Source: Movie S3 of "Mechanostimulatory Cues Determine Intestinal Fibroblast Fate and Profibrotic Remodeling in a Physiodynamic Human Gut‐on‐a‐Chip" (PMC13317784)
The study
The authors culture human intestinal fibroblasts in a microfluidic gut-on-a-chip, where fluid shear stress and cyclic stretch can be applied separately, with or without an epithelial layer, and test how these mechanical cues affect the fibroblasts.

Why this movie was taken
It follows normal fibroblasts (nFib, from a healthy donor), without epithelium, under continuous apical flow of medium (20 µL/h, shear about 0.00133 dyne/cm²). Single panel, grey transmitted light (appears to be phase contrast), no fluorescent marker. Cells sit on a porous, ECM-coated PDMS membrane; the regular array of circles matches its pores (10 µm diameter, 25 µm centre to centre). Kept at 37 °C, 5% CO2 on an EVOS microscope. Images were taken every 2 min; the printed clock (hh:mm) runs from 00:00 to 23:56. No scale bar; flow direction not stated. Unsure: the legend gives about 30 h, longer than the clock, and Movie S4 uses the same cells and flow, so the two files could be confused.

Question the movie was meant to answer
How do the shape, attachment and arrangement of the fibroblasts change over time, if at all, under continuous apical flow?

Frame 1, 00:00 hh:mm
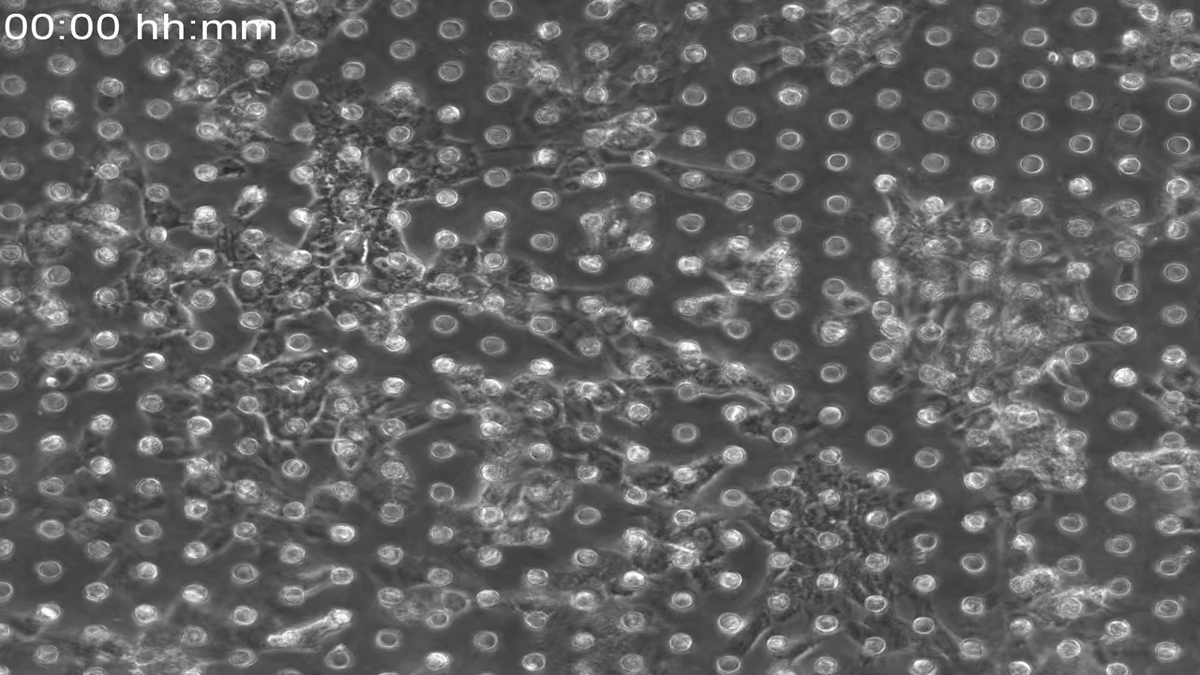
Intestinal fibroblasts normally live in the connective tissue beneath the epithelium, where they build and remodel matrix and sense force. Here healthy-donor fibroblasts sit without epithelium on a porous, ECM-coated membrane. On such coatings, fibroblasts generally hold on through integrin adhesions tied to contractile actin fibres, and they spread, polarise and crawl by balancing that traction against adhesion. The experiment asks whether continuous medium flow shifts this balance, causing cells to realign, retract, detach or regroup. The shear is very weak, far below what typically aligns endothelial cells, so any response could also reflect altered delivery or washout of nutrients and secreted signals.

At the start, the fibroblasts are attached but have not formed a continuous sheet. They gather in irregular, granular patches, one spanning roughly 100 µm judged by the 25 µm pore spacing, separated by bare membrane. Slender processes reach from the patches and link some neighbours, so many cells are spread and in contact, with no single orientation shared across the field. Some cells are blurred and many pores hold bright material, probably because cells overlap, extend into pores or lie at another depth; phase contrast cannot separate these. Whether the rough texture means healthy crowding, deposited matrix or stress remains open.

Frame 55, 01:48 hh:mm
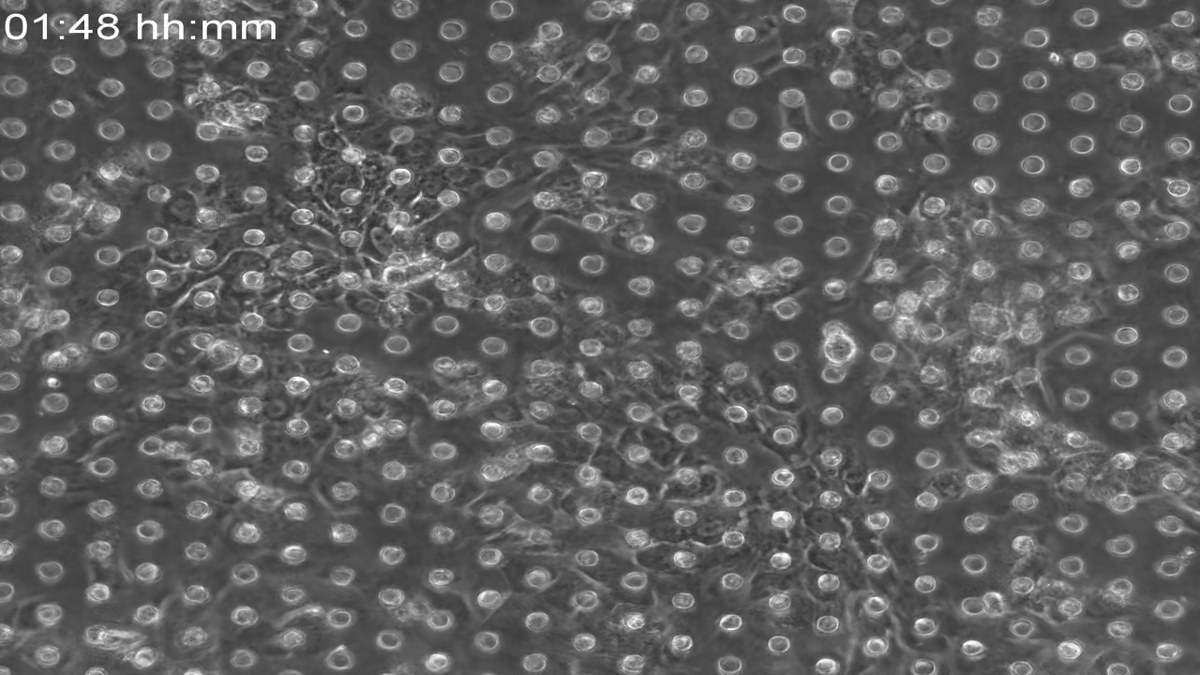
The fibroblasts first spread quickly, then keep crawling and respreading, so the patches change shape within two hours of recording while most cells stay attached. Bright, piled-up material falls from about 7% to 4% of the membrane between pores in the first quarter of an hour, probably as cells relax after handling or a change of conditions. Flattened cells then fill the bare membrane between the central group and the group beside it within the first hour, joining them into a looser, thinner network. In the upper-left cluster, cells extend and reposition long branching processes, while the bare strip beneath it widens as neighbours withdraw. Such exchange probably reflects actin-driven protrusion and actomyosin-driven retraction, with integrin adhesions turning over.

Smooth cell outlines, some enclosing oval nucleus-like shapes, favour living, spread cells over debris. Processes still point in many directions, so flow has imposed no shared alignment; without a static comparison, this motility cannot be credited to shear. Near the right-hand patch, a thin, spread cell pulls itself into a bright, rounded body between about 01:36 and 01:48. Contraction with partial loss of adhesion would do this within minutes; rounding for division is possible.

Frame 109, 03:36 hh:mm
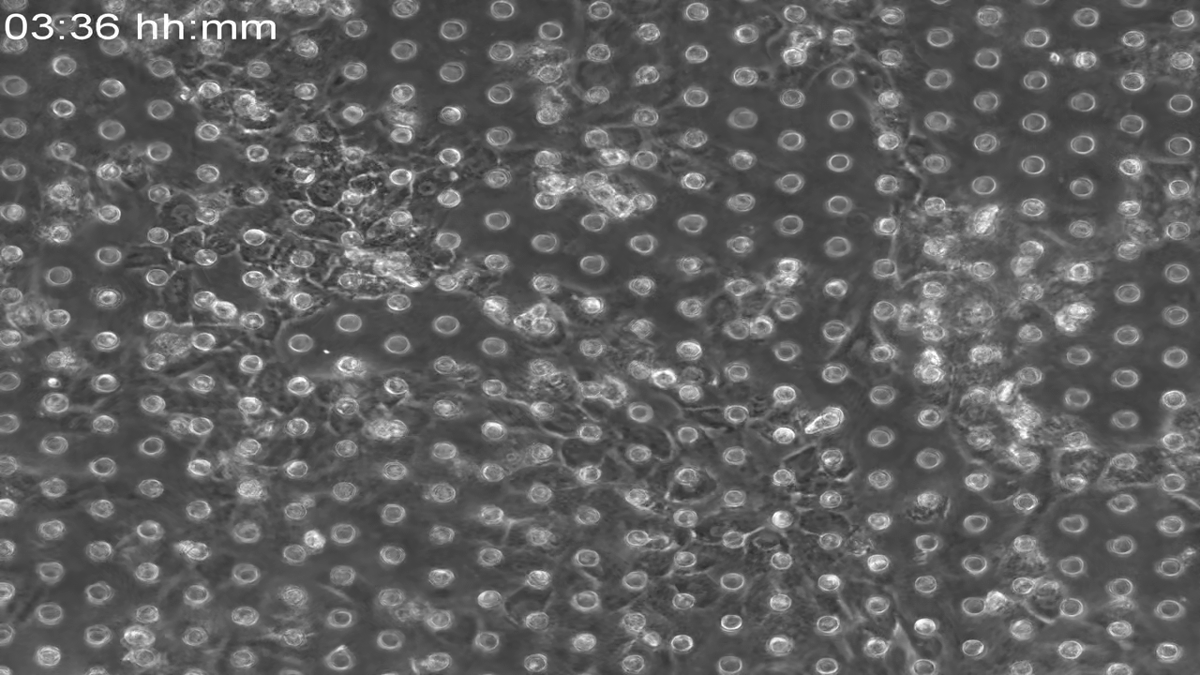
The fibroblasts are now drawing together in some places while respreading in others, so the network becomes more uneven without clear cell loss. In the upper centre, loosely spread cells pull into a compact, bright clump between about 02:40 and 03:20, leaving cleared membrane beside it. Contractility probably outpaces adhesion there, with cells tugging on one another, though active migration together would look similar. Beneath the upper-left cluster, cells border the bare strip with a smooth, curved edge, as expected of a margin under tension. Within that cluster, the long branching processes give way to a tighter mesh of cell outlines.

The rounded body near the right-hand patch is stretched between two neighbouring pores by 02:00, then flattens and dims by about 02:56. It therefore keeps its hold and respreads about an hour after contracting; no daughter pair is resolved. Meanwhile, a second cell turns into a bright rod between 02:24 and 02:32, shortens by 02:56 and stays compact at the central group's edge. Slender cells now form a strand from the top toward the right-hand patch, but no field-wide alignment has emerged.

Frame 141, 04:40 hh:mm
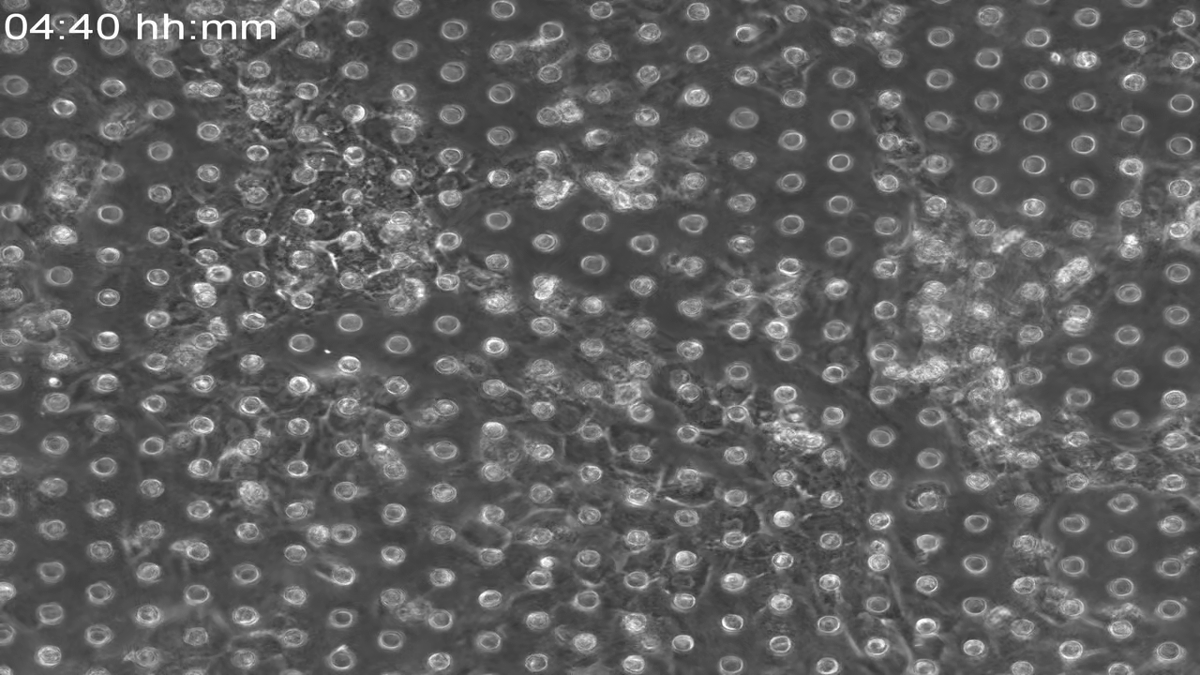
The fibroblasts keep trading spread for compact shapes, but rounding again proves reversible for one cell. The bright cell at the central group's edge stays compact until about 04:16, then by 04:32 merges into a flatter, granular clump. Just below the clear area in the upper centre, small bright bodies likewise give way to a star-shaped group with short processes. This favours temporary loosening and rebuilding of adhesions over flow stripping cells away, though I cannot exclude division.

Elsewhere, cells stay drawn together. The upper-centre clump reshapes without dispersing, and a smaller one bordering the bare strip shrinks into a tighter knot. The upper-left cluster pulls in its outer flank, exposing membrane there, while its mesh of outlines becomes denser and more granular, probably through contraction and overlap, although a change in cell height would look similar. Below the right-hand patch, cells thicken into a strand along a bare area. Processes still show no common direction, so flow alignment remains unsupported.

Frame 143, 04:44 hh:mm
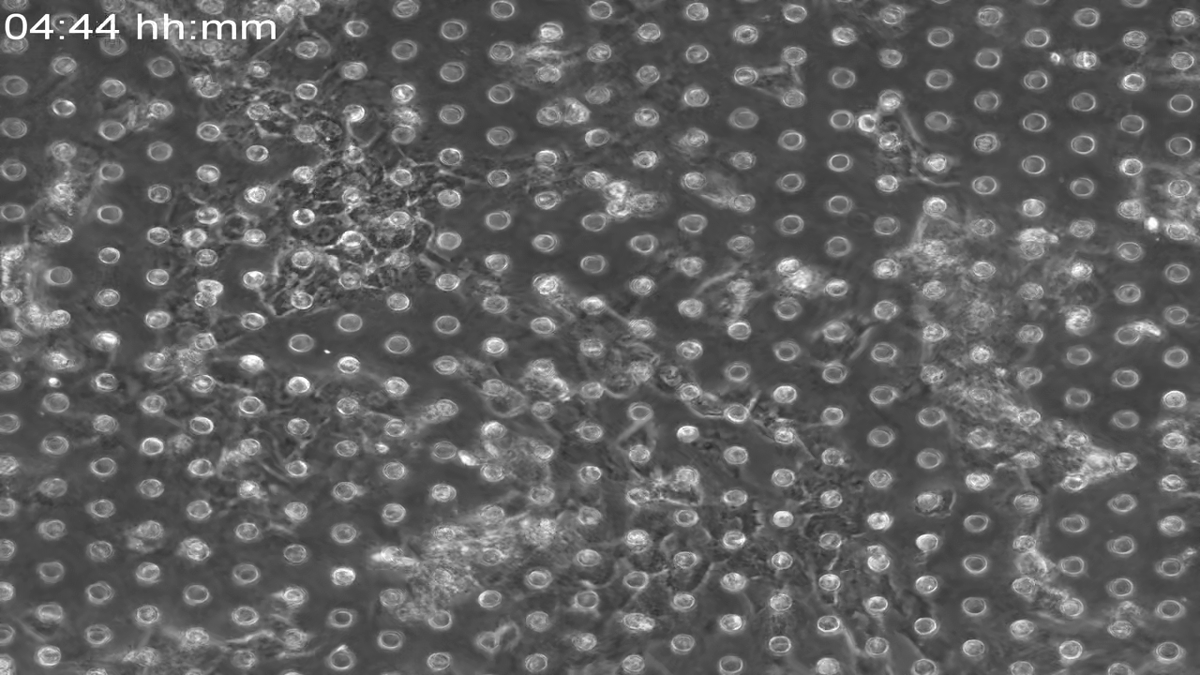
The fibroblast network is rearranged across the whole field, too much for four minutes of crawling. Fibroblasts generally move about a micrometre or less per minute, yet processes and whole groups here differ by tens of micrometres. Pores and a fixed bright speck in the bare strip stay in place, so this is the same field. Missing recording time is the likeliest explanation; a sudden flow disturbance could move loose cells, but would less easily rebuild attached processes everywhere. Speeds cannot be read across this step.

Between the two states, a granular cell mass roughly 100 µm long has appeared on largely open membrane below the centre; crawling, gathering and arrival from outside are all possible. The right-hand patch is flatter and tapers to a bright point, as a contracting, adherent group might, while the strand beyond it is gone. The upper-centre clump is smaller. The upper-left cluster keeps its mesh and the bare strip persists, so adhesion survives, still without shared alignment.

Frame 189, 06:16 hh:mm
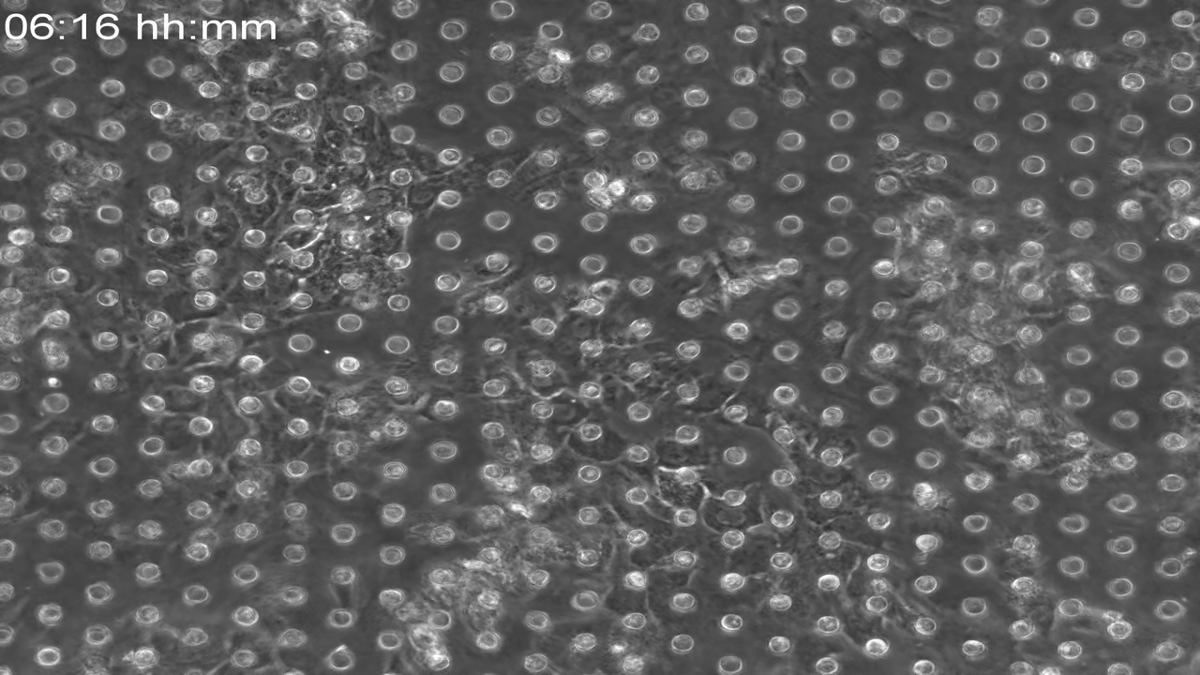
The fibroblasts first thin out and leave more membrane bare, then recover it, which suggests the break disturbed them before steady remodelling resumed. Compact material falls from about 6% to 4.5% of the membrane between pores within a quarter of an hour, while open membrane rises from about a third to 40%, then returns to 31% by 06:00. The granular mass below the centre pulls in its outer tip, which briefly gathers into a bright knob at 05:00. The whole mass then shifts tens of micrometres downward and thins at its margins. That is under about 1 µm per minute, a plausible crawling speed. Coordinated traction with rear retraction probably drives it, although drag on a loosely held group cannot be excluded.

The right-hand patch loses its bright tip and becomes more diffuse, as if relaxing or respreading. In the central network, cells form a more open mesh with curved outlines, and cells below the bare strip extend slender, branching processes. The strip itself persists. By contrast, the upper-centre clump resolves into a few bright rounded bodies from about 05:44, perhaps weakening adhesion or division; none is seen to leave. Processes still share no direction.

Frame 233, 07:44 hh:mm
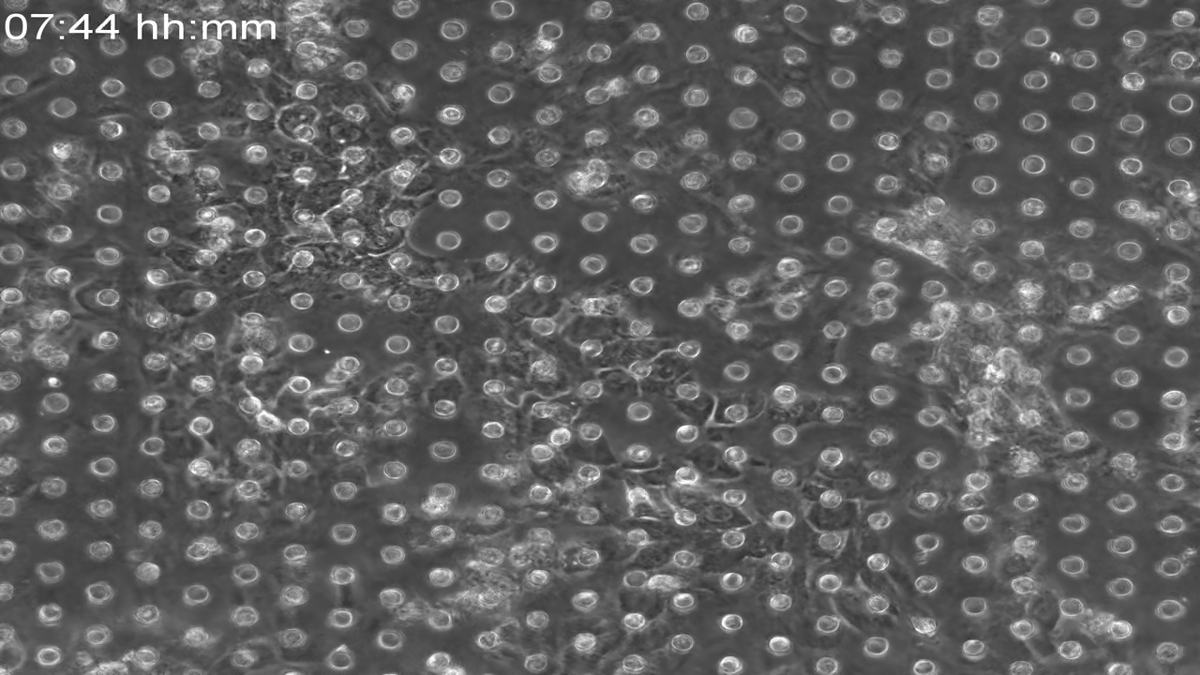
The fibroblasts are pulling one large group apart while others relax, so local tension seems to be exceeding the hold between neighbours. The right-hand patch narrows gradually, then by 07:44 has parted into a small triangular sheet with a sharp, straight edge and a denser, brighter body, with mostly cleared membrane between. That pattern suits contraction toward two separate anchor sites after linking cells gave way, although drag on loosely held cells remains possible.

The upper-left cluster withdraws the processes it extended toward the centre and by 07:00 shows a smooth, rounded margin there, another sign of an edge under tension. The granular mass below the centre thins and loses its outline, mainly after 07:12, probably by respreading or dispersal. In the upper-centre clump, the bright rounded bodies give way to a duller granular group, weakening detachment as their fate. Below the bare strip, a cell becomes bright and compact by 07:28. Orientation remains mixed.

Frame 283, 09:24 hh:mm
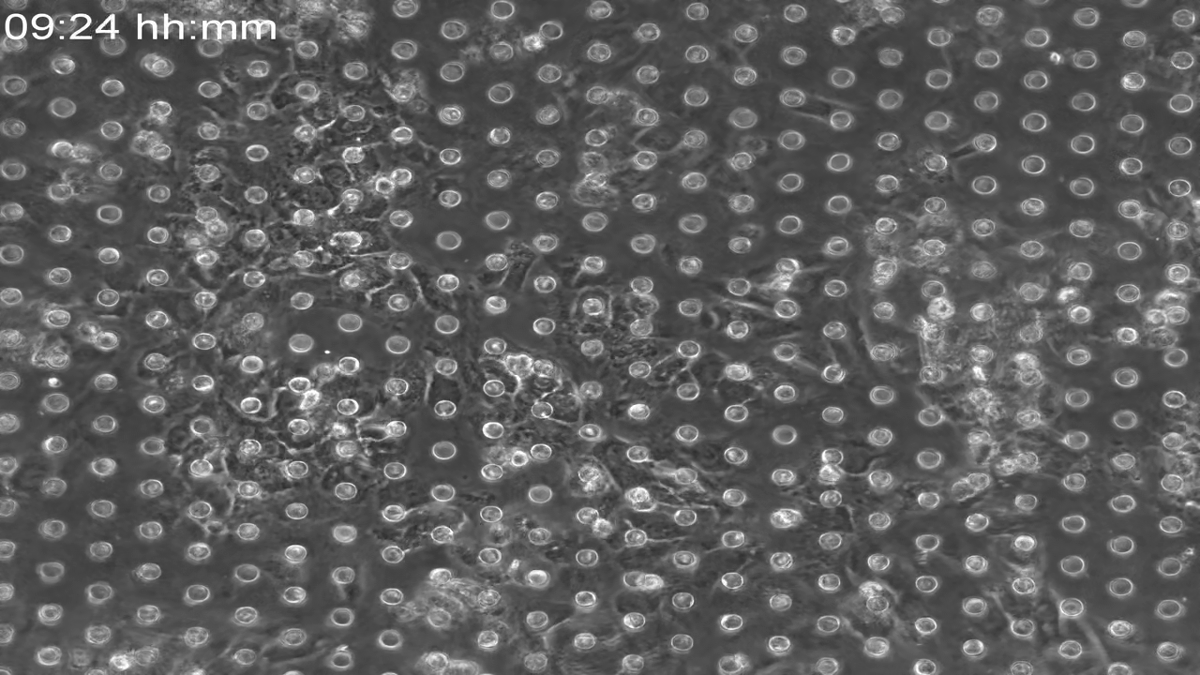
The fibroblasts are loosening and re-forming contacts, so the split on the right was not permanent. The small triangular sheet keeps its taut edge until about 08:48, then loses it by 09:08; by 09:24, the denser body beside it is looser and granular material again spans much of the gap. Tension there probably relaxed through adhesion turnover and respreading, although a change in cell height could also soften the edge.

Below the bare strip, cells build a denser mesh of curved outlines, clearest from 08:32, while several stay bright and compact. Across the strip, the upper-left cluster replaces its smooth margin with branching processes, suggesting renewed protrusion. The granular mass below the centre briefly draws into an elongated patch at 08:00, then shrinks. Beside it, a bright compact pair persists until 08:48, then gives way to slender processes by 09:08, again favouring reversible rounding. New spindle-like shapes toward the upper right point in different directions, giving no support for flow alignment.

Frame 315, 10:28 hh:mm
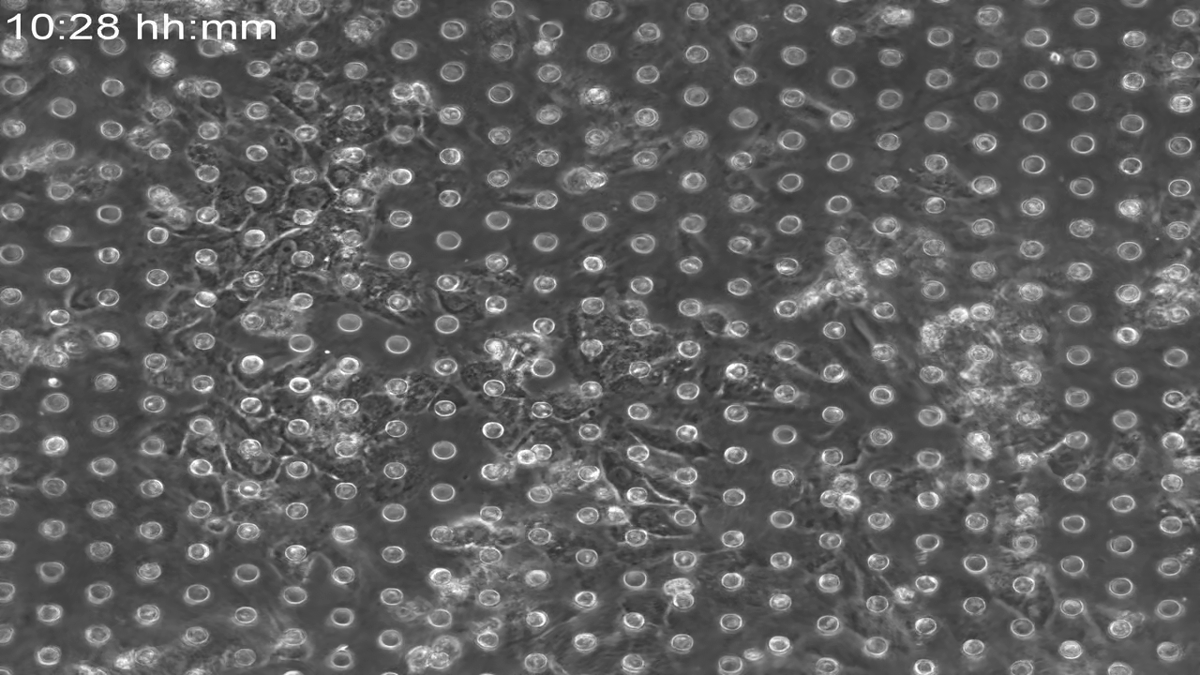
The fibroblasts are splitting the right-hand patch again, so its reconnection lasted less than an hour. From about 09:56, granular cells on its upper flank draw out toward the central network, and by 10:28 they form a separate, brighter clump with mostly clear membrane behind them. The denser body meanwhile compacts into a curved rim at its upper edge. Collective traction with stronger contraction than cell-cell hold probably explains this; drag on loosely attached cells is possible but would less readily compact both parts.

Elsewhere, cells spread. The upper-left cluster sends long processes across its lower part, and granular cells settle at the end of the bare strip by 10:08, shortening it. In the central network, several cells stay elongated side by side from 09:36, a local alignment not shared by neighbouring groups. Between centre and right, a bright oval cell moves about 20 µm in the 20 minutes after 09:36 and comes to rest against a bright neighbour already over a pore. The compact pair there by 09:56 therefore forms by crawling or being pulled together, not by division.

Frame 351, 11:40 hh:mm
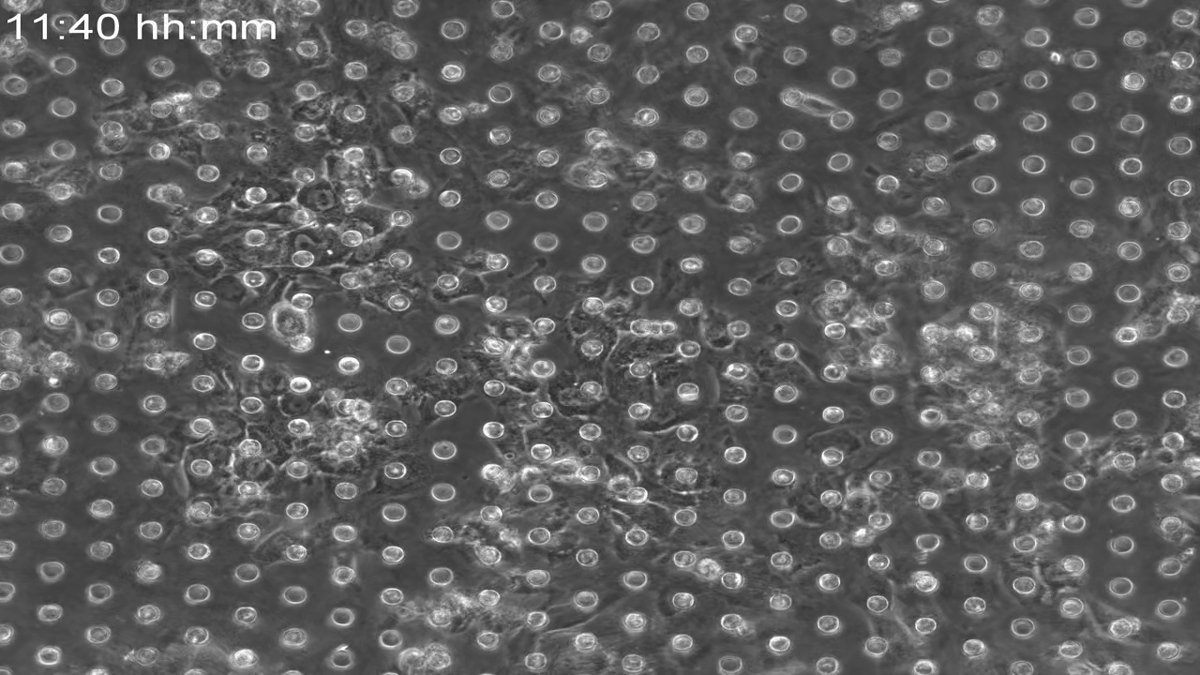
The fibroblasts are reversing several recent moves, so neither the split on the right nor the spreading into the bare strip lasted. The detached clump stays compact until about 10:52, then loosens and drifts back toward the denser body. By 11:40 its granular cells lie scattered along that body's flank, while the body has drawn into a broad, rounded mass and pulled away from its lower tail. Adhesion turnover with renewed traction probably explains this better than steady drag, which should not send cells back and forth.

Isolated cells retract. At the end of the bare strip, the granular material draws in from about 11:00 and by 11:28 is a large, smooth-edged bright cell on re-exposed membrane. An upper-right spindle shortens into a bright rod between 11:16 and 11:28. Both probably lost adhesion or became taller; cell rounding before division is possible for the first. Of the compact pair between centre and right, one cell dulls by about 10:52, while the other stays bright past 11:16 and flattens by 11:40 without resolving into daughters. Central side-by-side cells give way to curved outlines, so even that local alignment was temporary.

